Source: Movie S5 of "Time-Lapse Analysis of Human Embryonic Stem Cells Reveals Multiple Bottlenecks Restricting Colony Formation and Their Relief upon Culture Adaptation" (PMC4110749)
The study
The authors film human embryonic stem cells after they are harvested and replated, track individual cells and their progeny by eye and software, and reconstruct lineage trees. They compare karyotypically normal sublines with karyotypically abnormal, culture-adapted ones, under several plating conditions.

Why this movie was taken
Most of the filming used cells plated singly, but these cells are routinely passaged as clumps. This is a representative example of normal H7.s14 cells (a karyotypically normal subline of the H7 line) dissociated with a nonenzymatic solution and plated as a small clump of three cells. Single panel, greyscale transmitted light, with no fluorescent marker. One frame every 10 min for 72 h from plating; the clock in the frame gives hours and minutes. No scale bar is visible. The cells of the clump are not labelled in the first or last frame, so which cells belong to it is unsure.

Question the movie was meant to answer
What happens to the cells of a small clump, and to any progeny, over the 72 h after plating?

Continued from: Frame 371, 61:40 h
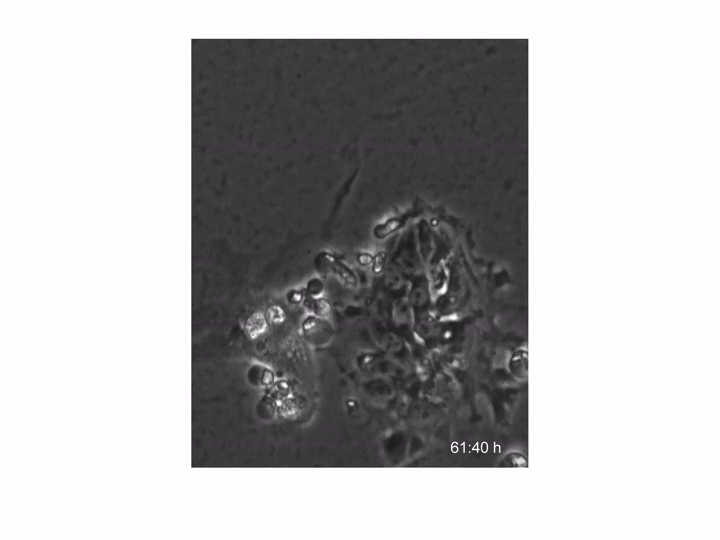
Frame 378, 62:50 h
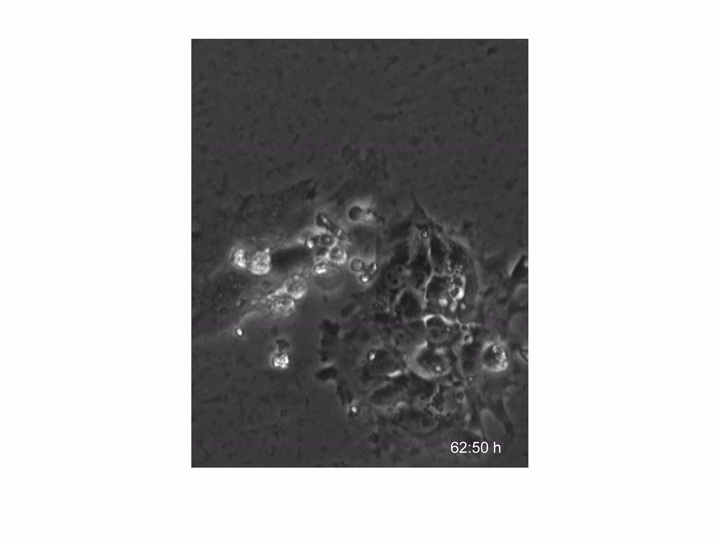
The colony keeps flattening into a broad epithelium while tension redistributes along its junctions. From 61:50 many nucleoli-bearing nuclei are distinct, and by 62:00 a long seam divides the lower half; it is then replaced by thick bright borders cupping two central cells. Their nuclei and nucleoli remain visible, so they are in interphase and not rounding for mitosis; actomyosin is probably concentrating at these borders. Scalloped lamellae extend from the left and lower rims, especially after 62:20. The blebs beside the upper seam persist as a cluster of spheres, now favouring a dying cell or retained fragments over transient bulging.

The thin cell replaces its upward process with a broad, ruffled sheet and shifts its dead cargo upward, leaving one small body behind by 62:30. The elongated body on the colony's upper-left rim comes away beside this sheet, again suggesting traction.

The right-hand sphere returns to the colony's flank by 62:20, so its outward drift was not a lasting loss; flat protrusions nearby may have moved it. I see no daughter pair.

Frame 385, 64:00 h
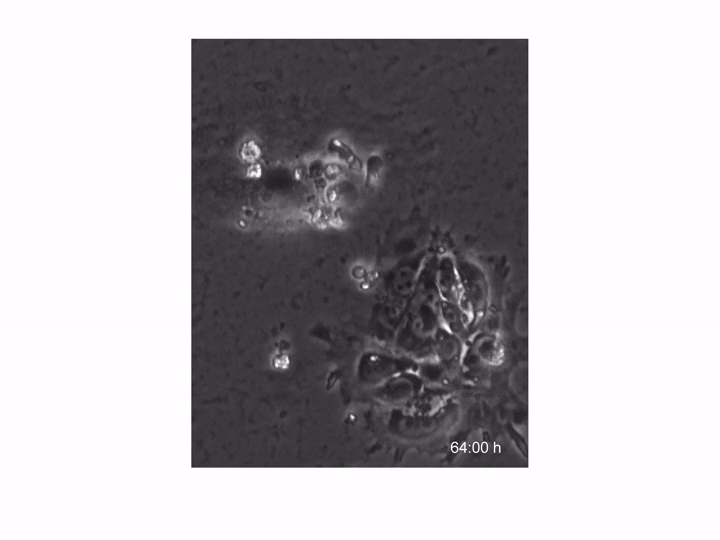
The colony stays spread and draws its junctions into long, taut lines. The thick borders cupping the two central cells are largely gone by 63:10 without visible daughters, so that was temporary tension rather than division. From 63:20 bright seams converge on the upper tip and by 64:00 enclose a spindle-shaped group of cells, probably as actomyosin pulls along cadherin junctions. Neighbouring cells lie flat, showing interphase nuclei with several nucleoli. The spheres among these seams shrink to smaller beads, suggesting a dying cell's fragments are being dispersed, hidden or engulfed.

The left rim's foot-like protrusions extend and retract within tens of minutes, while the lower lamella broadens into a smooth arc.

The thin cell crawls upward and away, pulling in its lower-left tail and compacting. The elongated body and most of its dead cargo move with it, strengthening the traction idea, but a small sphere cluster stays beside the colony. The right-flank sphere remains unspread. I see no mitosis.

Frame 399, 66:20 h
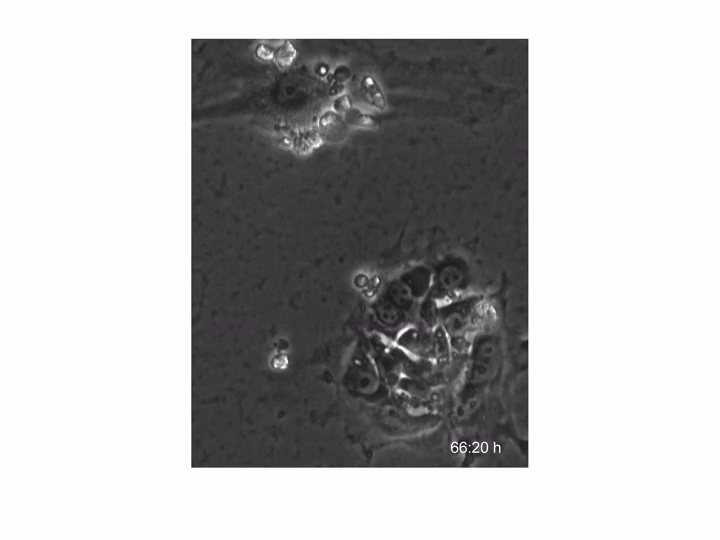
The colony shifts its tension from the upper tip to its centre. The seams enclosing the spindle-shaped cells run nearly parallel at 64:20-64:50, then break up by 65:10 as the upper cells spread a thin, pointed lamella. These cells flatten into broad polygons with clear, nucleoli-bearing nuclei, so they appear to be interphase cells. By 66:20 the brightest borders cross in the middle, where cells are crowded, probably because actomyosin is pulling on cadherin junctions there while integrins anchor the rim. A slender projection above the upper edge at 66:00-66:20 may be a filopodium or retraction fibre.

On the right flank, the unspread sphere turns ragged from 65:30 and shifts upward, favouring death. A flat nucleated cell is clear below it by 66:20, but it may only have been exposed by thinning.

The thin cell moves farther away, stretching processes both ways and carrying its dead cargo. The colony keeps its cohesion without it, so lasting contact is not needed. I see no mitosis.

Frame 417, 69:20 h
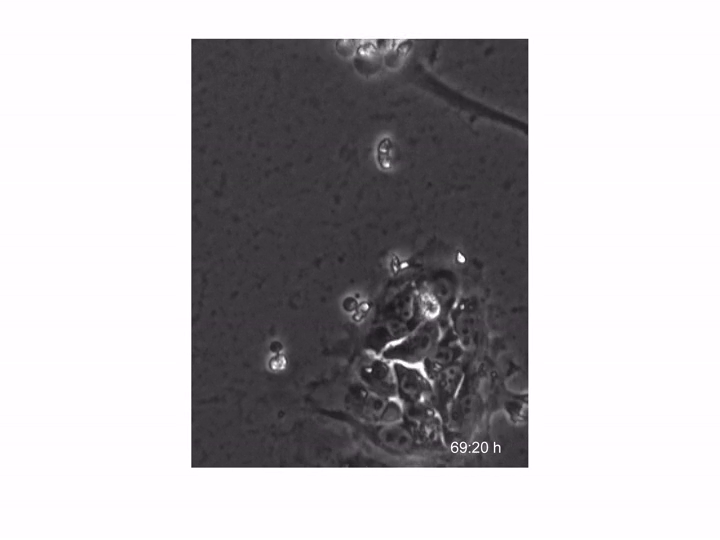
The colony keeps tightening its centre while the upper edge fails to hold its spread. By 67:20 the thin upper lamella has broken into angular profiles, and small dense bodies then remain along that rim, probably pinched-off cytoplasm or dead-cell fragments. In the middle, nearly parallel seams rearrange into a branched network by 68:50, as expected if actomyosin pulls on cadherin junctions while cells exchange neighbours. Lower cells stay flat with nucleoli-bearing nuclei, and a pointed process extends from the lower-left flank.

One upper cell appears round and bright by 67:50. This is a plausible mitotic candidate, but by 68:20 it is smaller and irregular, and it remains rough at 69:20 without visible daughters, so death now seems likelier.

The thin cell leaves most of the field, trailing a thick process. It drops one elongated body by 67:50, which then barely moves, strengthening the case for passive transport. The ragged right-flank sphere probably drifts down to the field edge.

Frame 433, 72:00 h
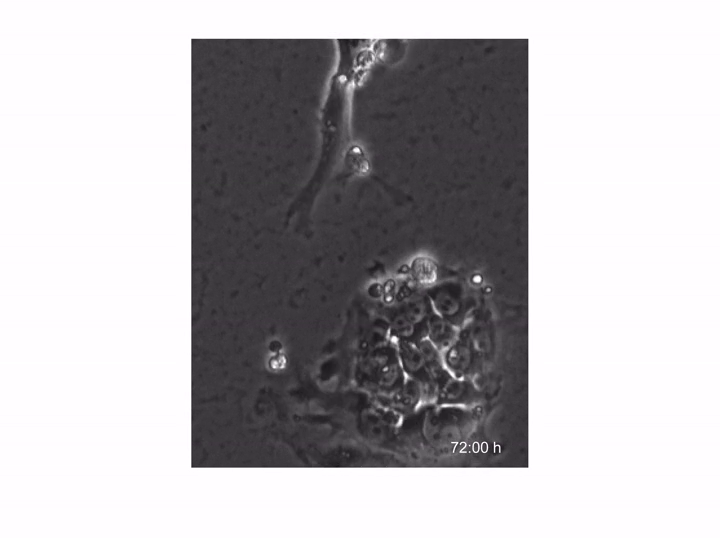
The colony ends the 72 h as a compact, living epithelium that is probably still dividing while it pushes failing cells to its edge. Just beneath the rough round cell, a neighbour whose nucleus was clear at 69:20 loses that outline and rounds by 69:40-69:50. From 70:20 two smaller cells lie in its place, and by 70:50 each has a nucleus, so it probably divided, although crowding hides the split itself. The rough cell instead moves outward and by 72:00 bulges beyond the rim, beside a row of spheres. Having produced no daughters in over 4 h, it is probably being extruded by its neighbours' actomyosin. Inside, bright seams rearrange within tens of minutes and a long taut border forms across the lower colony by 71:30, so cadherin junctions remain dynamic. The upper lamella briefly spikes, then shortens, while flat processes spread at the lower left.

Roughly fifteen nuclei are now visible, against six or seven plus the two recruits at about 46 h. Several divisions must therefore have passed unseen in the crowded middle of the movie, some perhaps hidden among the domes, though the count is approximate.

The thin cell returns, sending long processes downward; one reaches the dropped body and appears to pull it aside, again supporting traction.

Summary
Human embryonic stem cells survive here as a cohesive epithelium that grows by division and recruitment while shedding failing cells. The probable clump attaches, and the round cell on it divides at about 01:20. Spread by 4.5 h and joined by bright borders at 7.5 h, its roughly four cells become five when another divides at 10:00 and six after a third division at 25:00. Several nearby single cells shrink, bleb or disappear, but the lower-left cell survives and divides at 20:40. The patch crawls as a unit, alternating spreading with contraction; cadherin junctions and actomyosin probably drive this, though neither is labelled. Between 43:10 and 46:10 the colony incorporates the lower-left sister pair. A cell rounds up on the colony at 33:50 and leaves at 36:10, three more round on its right flank by 46:30 without respreading, and from 54:20 a blebbing cluster forms and is displaced outward. A very thin, probably differentiated cell repeatedly touches the colony and seems to haul dead material away. At 72:00 a compact colony of roughly fifteen nuclei remains, with taut junctions inside and failing cells at its rim.

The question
Largely answered for the group, not for every cell. The probable clump survives, stays together, divides and becomes a larger living colony while losing some progeny. Three divisions in it are visible (01:20, 10:00, 25:00), one in the separate lower-left cell (20:40), and another is probable at about 69:40-70:20. The rise from six or seven nuclei (38:20) plus two recruits to about fifteen implies further divisions hidden by crowding. Death is supported by persistent blebbing and spheres that never respread (46:30, 54:40, 67:50-72:00). Clump membership at 00:00 is inferred, overlap makes counts approximate, and later lineages are unresolved. One movie without a single-cell control cannot show that clumping caused survival, and one lone cell also lived and divided.

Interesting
First, the thin cell gathers and drags dead cells, apparently stripping spheres from the colony at 59:00–59:20. It might be a differentiated cell clearing corpses, or merely sticky. I am fairly confident of transport, but not of engulfment. Lineage and membrane markers, a pH-sensitive corpse dye and removal of this cell would test this.

Second, the colony repeatedly contracts and respreads, and the contractions at 09:10–10:50 and 24:20–25:20 coincide with a cell rounding for mitosis. Rounding may pull in protrusions and help reset the direction of travel, but the domes at 41:10–42:30 and the collapse at 46:10 have no clear division, so fluctuating tension or contact with the thin cell may act there. I am confident of the shape changes and of these two divisions, not of the causal link. Myosin, E-cadherin and histone reporters, with mild ROCK inhibition, would separate these explanations.

Third, an initially separate cell divides and its daughters join at 43:10–46:10, so a colony can grow by recruitment and need not descend only from its clump. Other time-lapse work also describes human pluripotent cells that migrate to and fuse with colonies (PMC4585647). I am confident of the division and fairly confident of the merger, less so of the cells' identity. Differently labelled founders, with OCT4 and E-cadherin staining, would test both.

